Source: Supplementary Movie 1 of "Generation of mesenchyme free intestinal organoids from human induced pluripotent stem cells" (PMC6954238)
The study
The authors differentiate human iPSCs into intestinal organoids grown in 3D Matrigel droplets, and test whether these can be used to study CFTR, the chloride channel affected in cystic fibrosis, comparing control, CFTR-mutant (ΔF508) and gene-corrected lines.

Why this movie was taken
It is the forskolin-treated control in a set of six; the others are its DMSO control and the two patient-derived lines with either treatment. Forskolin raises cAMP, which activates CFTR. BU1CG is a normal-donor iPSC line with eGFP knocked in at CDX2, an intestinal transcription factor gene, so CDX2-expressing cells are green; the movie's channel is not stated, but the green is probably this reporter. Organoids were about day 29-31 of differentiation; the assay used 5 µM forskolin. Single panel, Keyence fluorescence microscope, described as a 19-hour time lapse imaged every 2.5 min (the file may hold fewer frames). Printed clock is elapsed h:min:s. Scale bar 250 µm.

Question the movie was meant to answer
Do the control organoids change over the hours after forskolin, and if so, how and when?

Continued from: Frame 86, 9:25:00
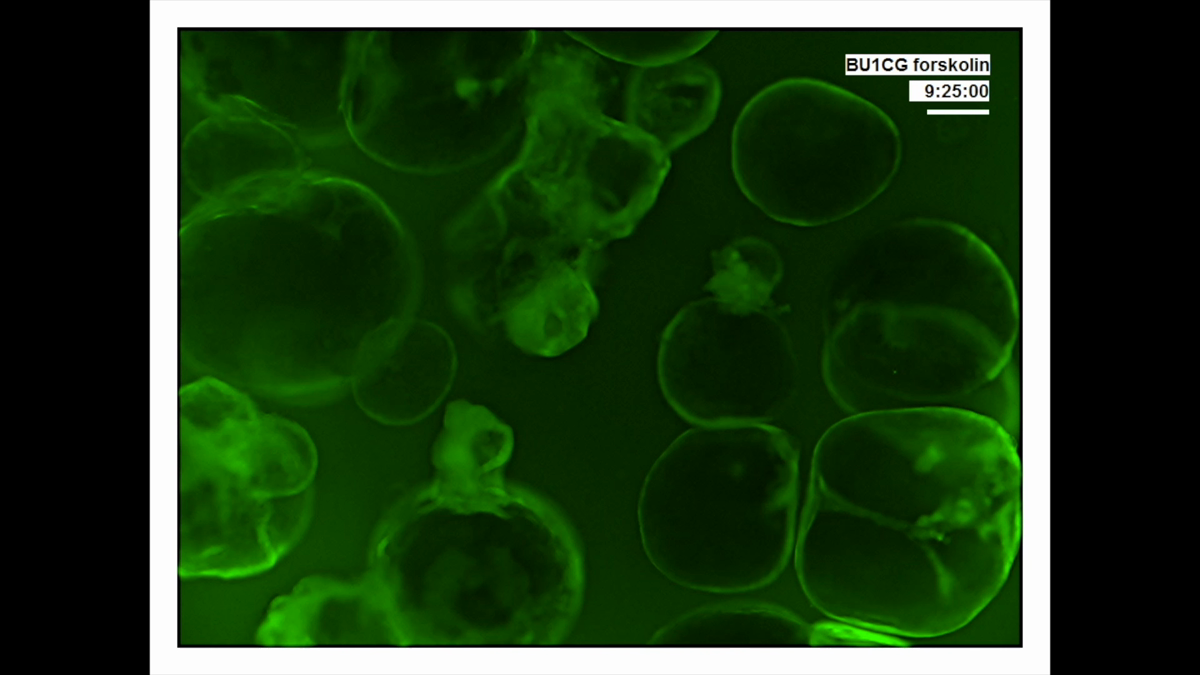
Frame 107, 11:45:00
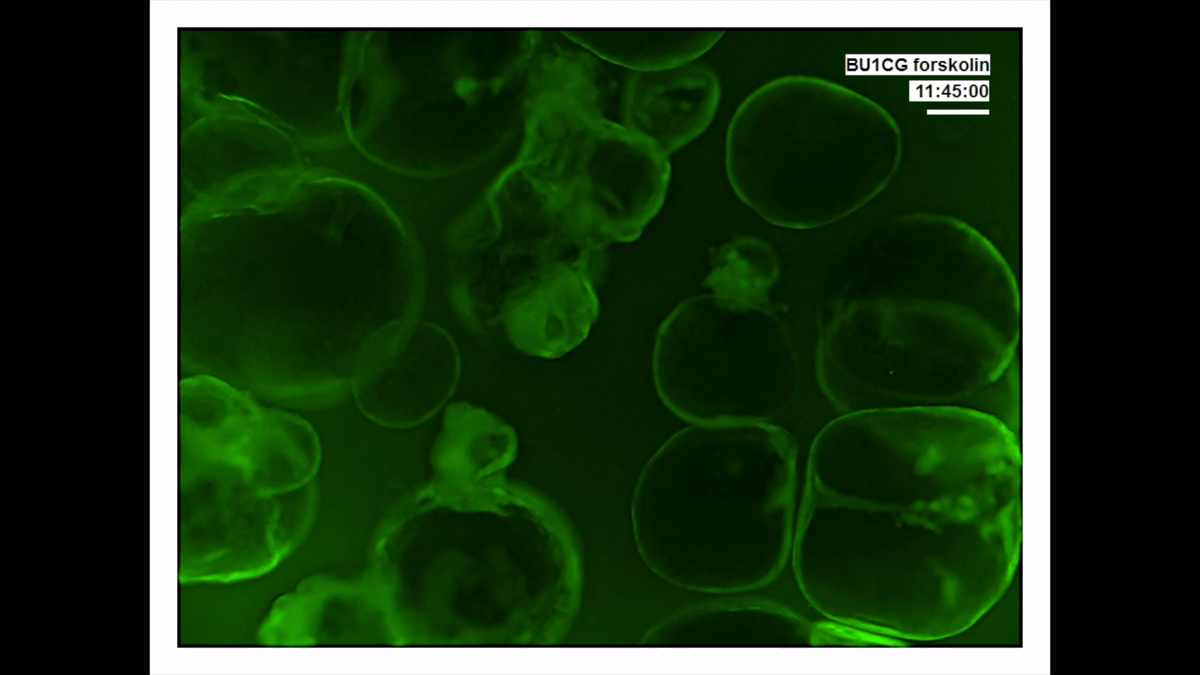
The smooth cysts keep filling, but the pace is still easing: the isolated cyst gains about 3-4% in each direction, roughly 11% in volume if its depth follows, compared with about 13% in the previous equal interval. The oval cyst widens by 2-3%, still mostly into open gel, and the free rims of the overlapping pair move outward. Secretion still exceeds leak, but wall tension, back-pressure or weaker secretory drive may be narrowing the margin. As the cyst above the oval one enlarges, it shifts the small organoid perched on it.

Several folded compartments are now refilling. The lower-left cluster expands on every visible side, its free-side lobe by about 30 µm, its top by about 20 µm and its lower rim by about 15 µm. The central cluster's hollow chamber rounds up and advances by about 20 µm, and the compact organoid's flank pocket bulges similarly. Outward movement on opposite sides rules out drift and suggests that these compartments have resealed or now secrete faster than they leak. The central cluster's wall facing its large neighbour is still folded inward, so recovery is patchy.

In the strand-containing cyst, a branch of the internal strand tears between 10:17 and 10:25. The main strand, until then pulled down at the junction, springs straight while a stump stays near the opposite wall, so the strand had been stretched taut by the swelling cyst.

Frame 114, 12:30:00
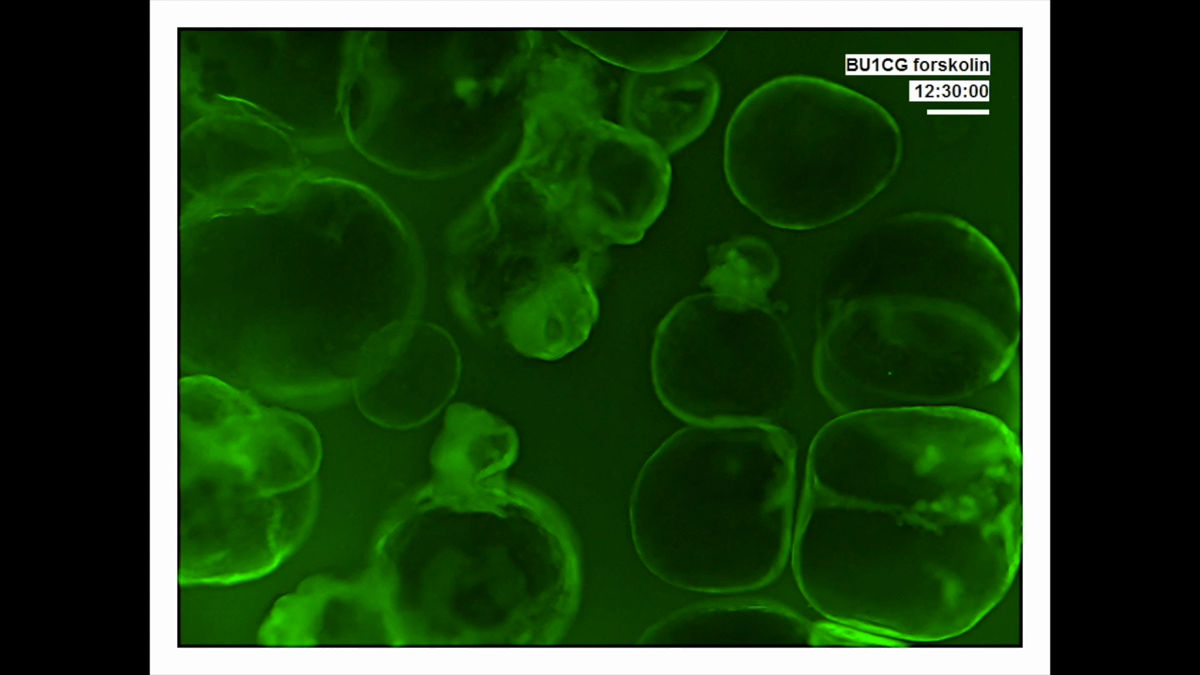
Smooth cysts keep gaining slightly more fluid than they lose, and parts of the folded organoids go on refilling. The isolated cyst gains about 1% in each direction, about 3% in volume if its depth follows. That is close to the eased pace of the previous interval, so filling has slowed but not stopped. The oval cyst gains a little less, again into open gel, while the crowded strand-containing organoid gains about 0.6% and its torn strand does not rejoin.

The lower-left cluster's lower rim, free-side lobe and top all edge outward again by about 4-8 µm, which whole-cluster drift would not produce. The central cluster's hollow compartment and bright lobe also extend by about 5-7 µm, and the compact organoid's flank pocket bulges a little more. Each shift is small, but their continued direction strengthens the idea that some compartments are sealed enough to hold new fluid. Tissue growth or relaxation of a contracted wall remains possible. The rippled organoid stays slack, so this recovery is not general.

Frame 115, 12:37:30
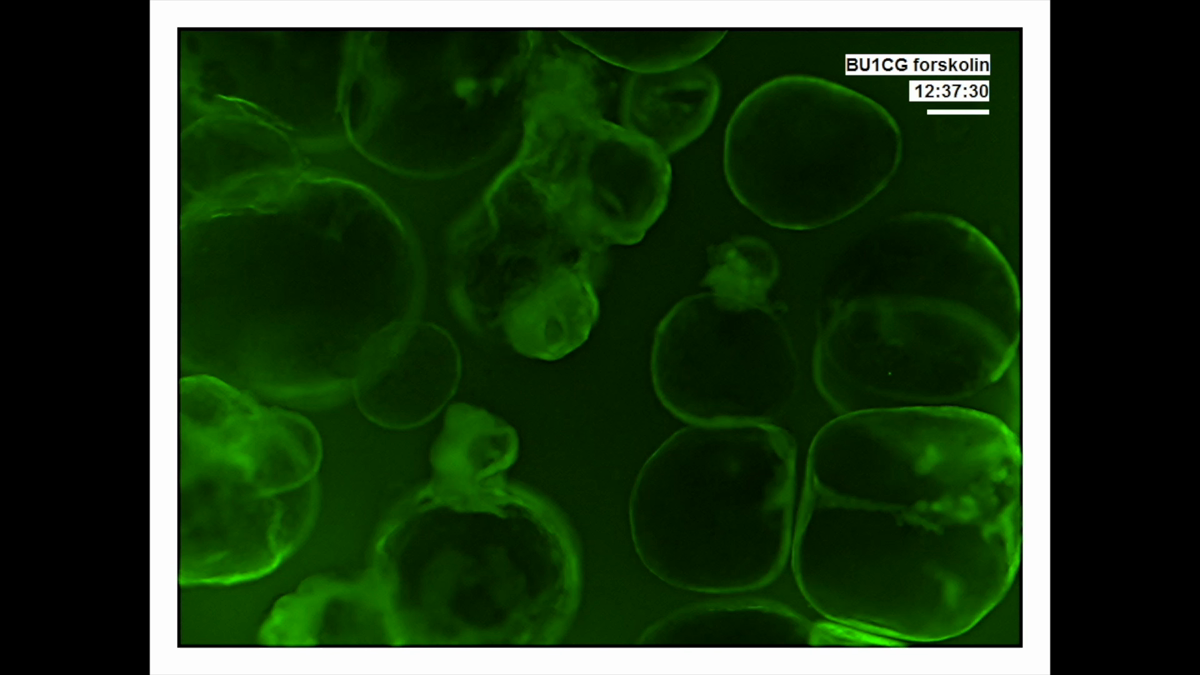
The organoids hold their size and shape over these seven and a half minutes, with no measurable swelling, rupture or collapse. At the recent pace of a little over 1% in 45 minutes, the isolated cyst should widen by only about 0.2% now, too little to detect, so its unchanged smooth outline fits slow continued secretion and a brief pause equally well. What it does show is that the epithelium is still retaining its fluid.

The lower-left cluster's free-side lobe and lower rim, the central cluster's hollow compartment and the compact organoid's flank pocket all keep the ground they had regained. That suggests these compartments are not leaking rapidly, but it adds no new evidence of refilling. The rippled organoid remains slack. Gel and epithelium dim together, so this does not indicate lower CDX2 expression.

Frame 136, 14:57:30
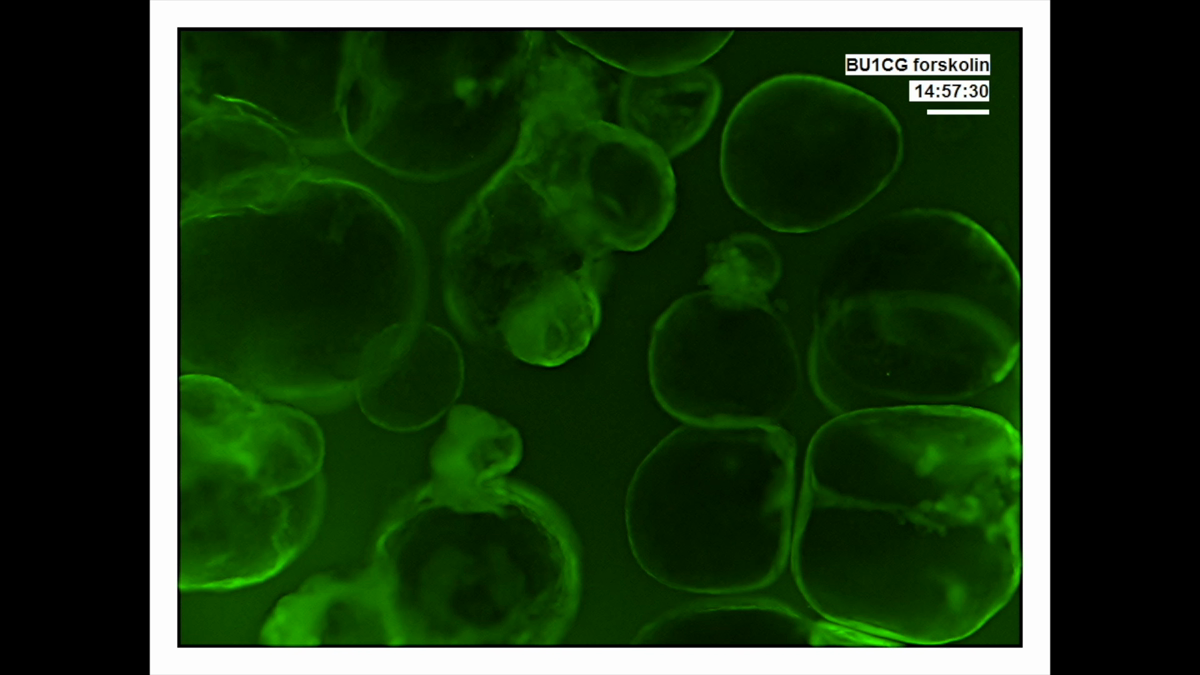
The central cluster is now clearly refilling. Its wall facing the large neighbouring cyst unfolds and loses much of its inward notch by about 13:45, its hollow compartment bulges the opposite way by about 18 µm, and its bright lobe advances nearly 30 µm into open gel. This gradual expansion in several directions rules out simple drift, and an unfolding wall fits fluid building behind slack epithelium. Some compartments have therefore probably resealed enough for secretion to beat leak, although relaxation of a contracted wall or tissue growth could add to it. The lobe may be partly pushed by the chamber behind it, since its small dark pocket does not enlarge.

The lower-left cluster's lower rim and free-side lobe also extend by about 15-20 µm, and the compact organoid's flank pocket bulges by about as much while its head sinks a little more. The rippled organoid stays slack.

The isolated cyst gains about 3% in each direction, roughly 9% in volume if its depth follows, close to the eased pace. The oval cyst widens by about 1.5%, again into open gel.

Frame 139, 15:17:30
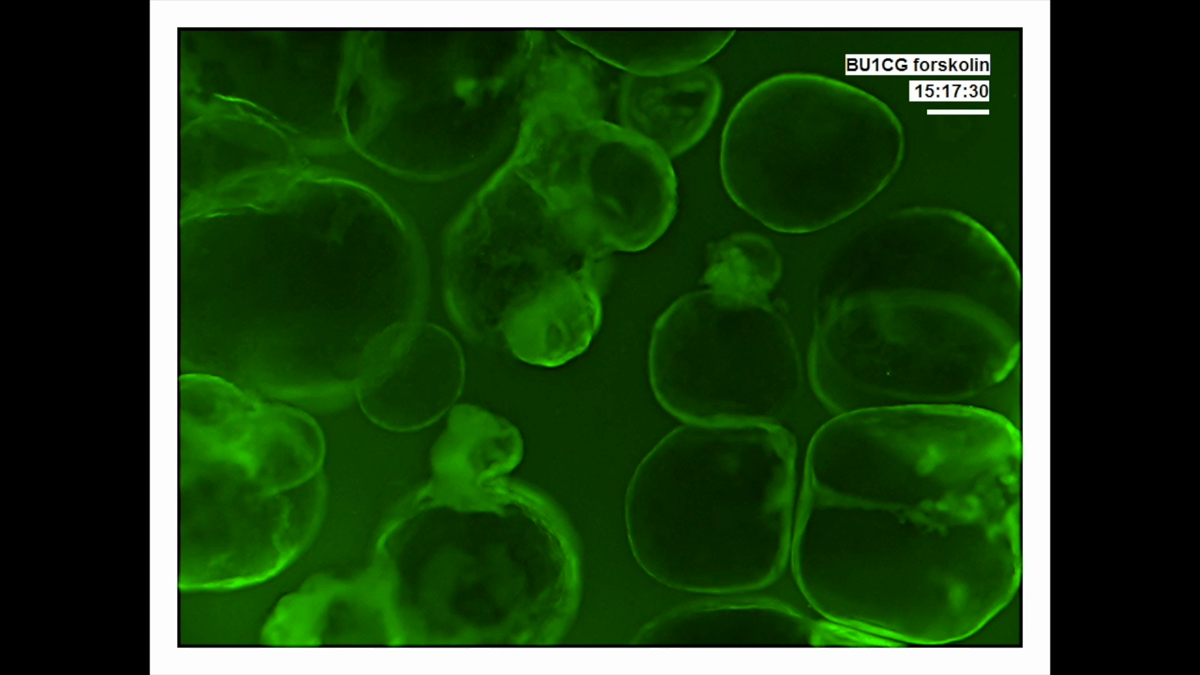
The organoids go on changing very slowly over these twenty minutes, with no rupture, collapse or new burst of swelling. The isolated cyst and the oval cyst keep smooth, taut outlines and widen by about 0.4%, just what the recent pace of roughly 3% in 140 minutes predicts for the isolated cyst, so slow fluid accumulation continues without a pause.

The central cluster keeps the ground it regained: its hollow compartment stays rounded and edges outward by about 3 µm, while its bright lobe neither advances measurably nor retracts. The compact organoid keeps its flank pocket and neck, and the lower-left cluster's lobes stay extended. These compartments are therefore not losing fluid quickly, which is compatible with resealing, though relaxed walls would hold their shape too. Gel and epithelium brighten together, so this is not evidence of greater CDX2 expression.

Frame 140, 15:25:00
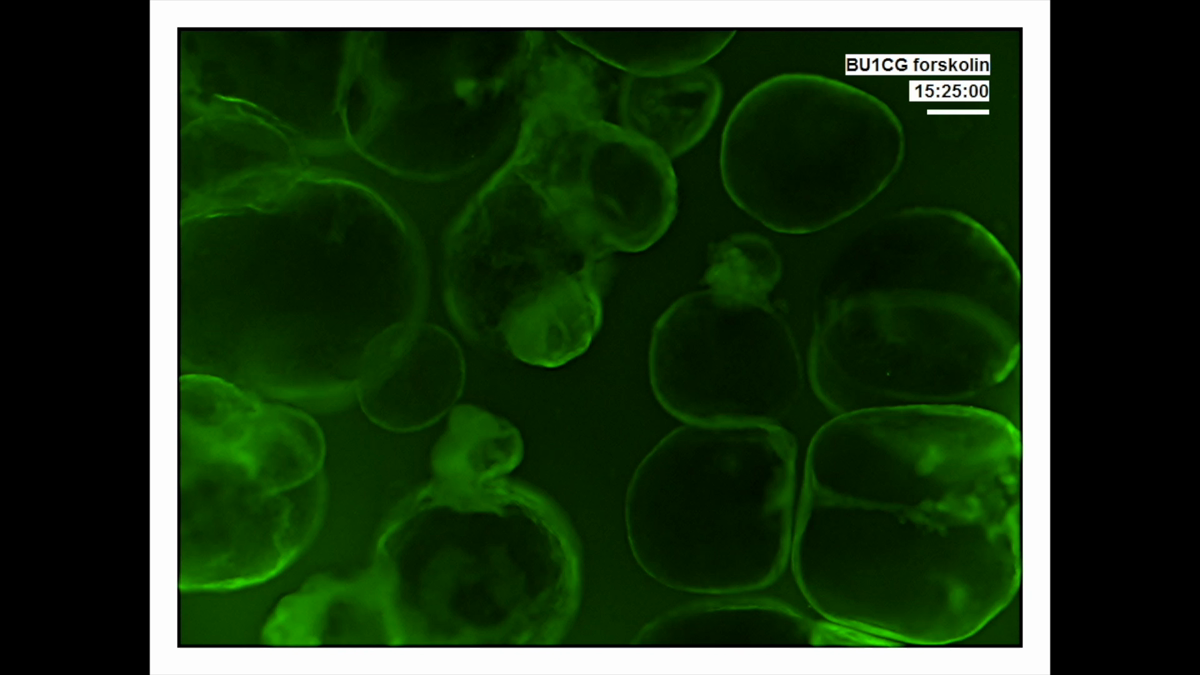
The organoids do not visibly change over these seven and a half minutes. The isolated and oval cysts keep the same smooth, taut outlines, and at their recent pace they would widen by only about 0.2%, too little to detect. Slow CFTR-driven filling could therefore be continuing or paused, but the epithelium is clearly holding the fluid it has gathered.

The compartments thought to have resealed also hold: the lower-left cluster's free-side lobe and lower rim, the central cluster's rounded chamber and the compact organoid's flank pocket neither advance nor retract. The small thin cyst keeps its round outline against its large neighbour, so it is not being pushed measurably further. This stability argues against rapid leakage, without adding evidence for refilling. Gel and epithelium dim together, so CDX2 expression need not have fallen.

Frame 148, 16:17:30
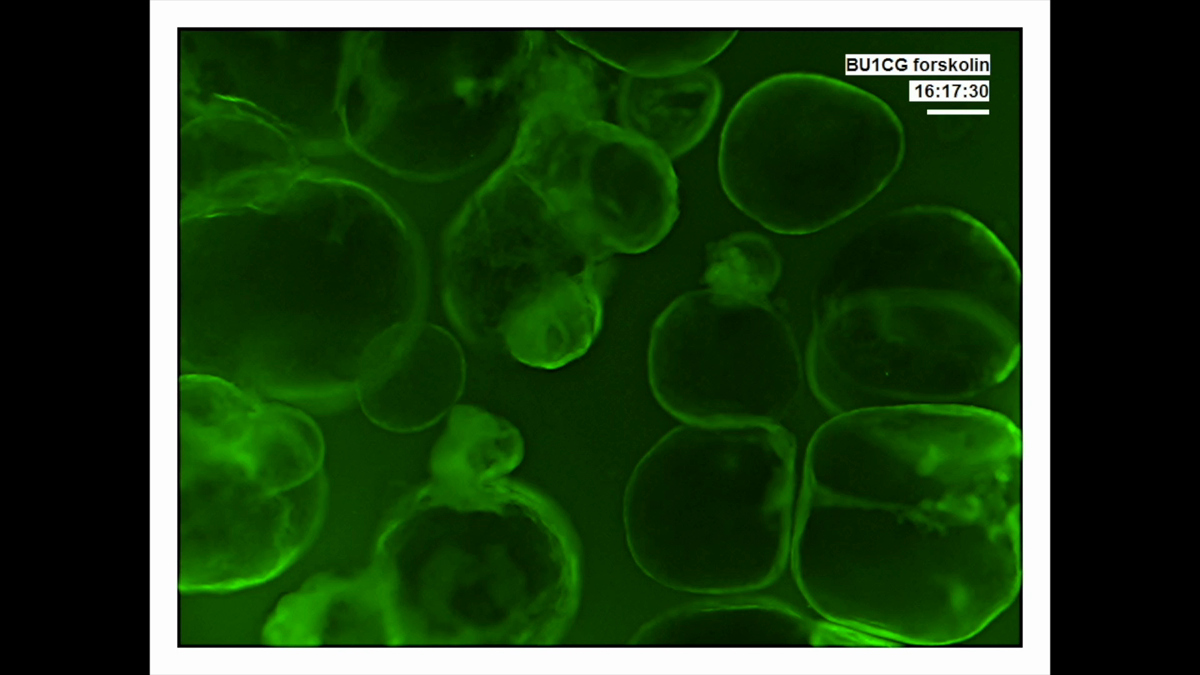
Slow fluid accumulation is still going on more than sixteen hours in. Over 52 minutes the isolated cyst gains about 1% in each direction, roughly 3% in volume if its depth follows, with its rims edging outward on opposite sides. The oval cyst gains about 0.4%, again into open gel, and the cyst above it about 0.6%. The isolated cyst has kept nearly the same eased pace since about twelve hours, so its balance between secretion and leak or wall tension has probably changed little, and there is still no plateau.

The central cluster's rounded chamber and bright lobe also extend by about 4-8 µm into open gel, continuing their earlier direction, compatible with refilling. The lower-left cluster and the compact organoid with its flank pocket essentially hold, arguing against renewed leakage. Gel and epithelium brighten together, so CDX2 output cannot be judged.

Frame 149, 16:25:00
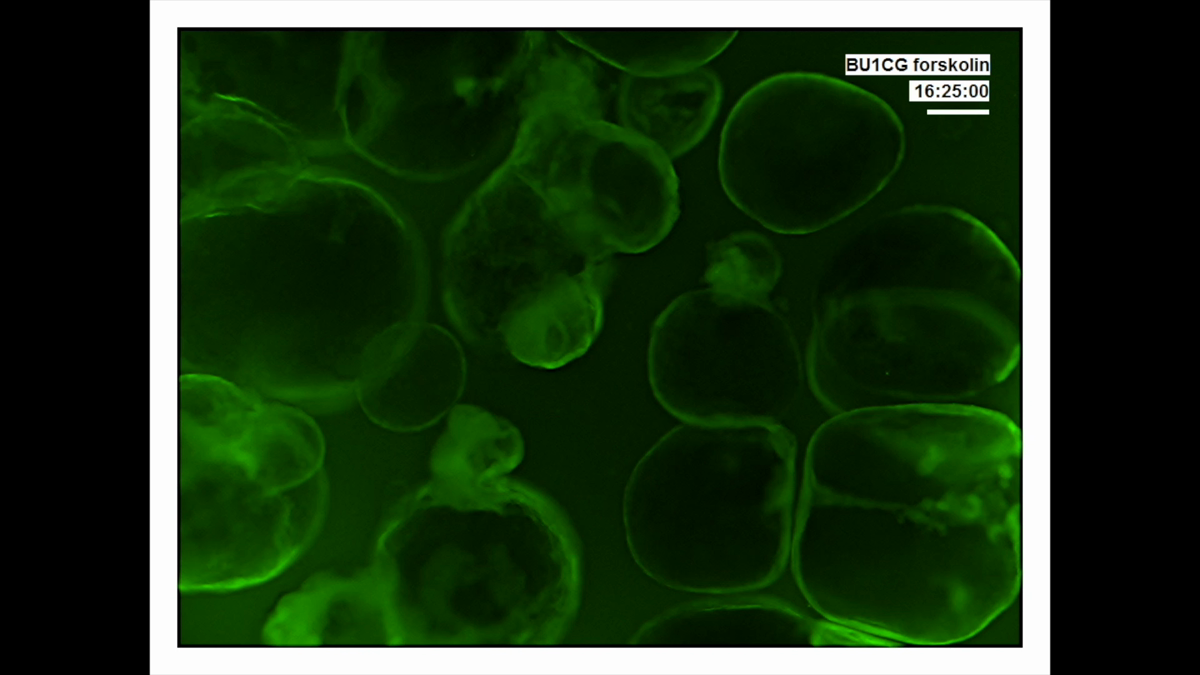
The organoids do not visibly change over these seven and a half minutes, with no rupture, collapse or new burst of swelling. At the pace just measured, the isolated cyst would widen by only about 0.2%, so its steady, taut outline neither supports nor contradicts the slow CFTR-driven filling that the previous 52-minute comparison revealed. It does show that the epithelium still holds its fluid.

The lower-left cluster keeps its extended free-side lobe and smooth lower rim, and the small thin cyst stays round against its large neighbour. The central cluster's rounded chamber and the compact organoid's flank pocket also hold, so none of these compartments is leaking fast enough to see, though this adds no evidence of refilling. Gel and epithelium dim together, so lower CDX2 expression cannot be inferred.

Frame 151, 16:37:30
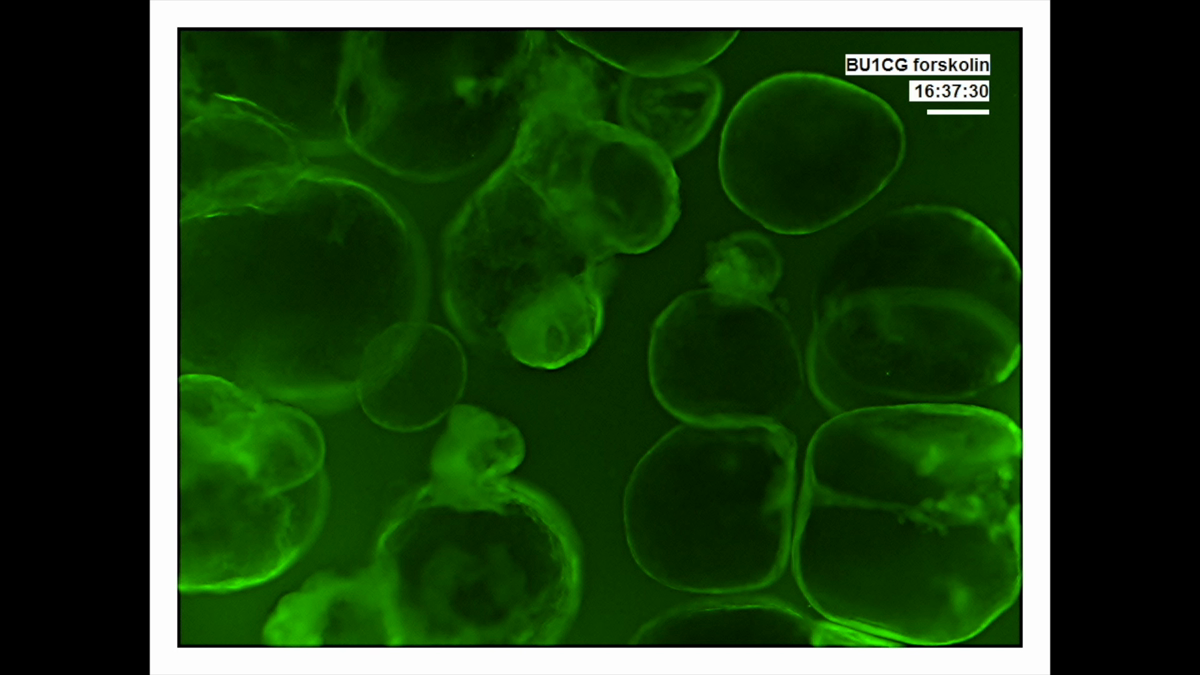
The organoids hold their volume and shape over these twelve and a half minutes, with no rupture, collapse or new burst of swelling. At the pace measured up to 16:17, the isolated cyst would widen by only about 0.3%, so its smooth, taut outline is compatible with slow CFTR-driven filling but cannot confirm it. The oval cyst and strand-containing organoid also stay taut, so their epithelia are still keeping in the fluid they have gathered.

The small thin cyst may edge away from its large neighbour by well under 1% of its width while staying round. That would suit further gentle pushing, but the shift is too small to count as an event. The central cluster's rounded chamber, the lower-left cluster's free-side lobe and the compact organoid's flank pocket neither advance nor retract, which argues against fast leakage without showing refilling. Gel and epithelium brighten together, so CDX2 expression need not have risen.

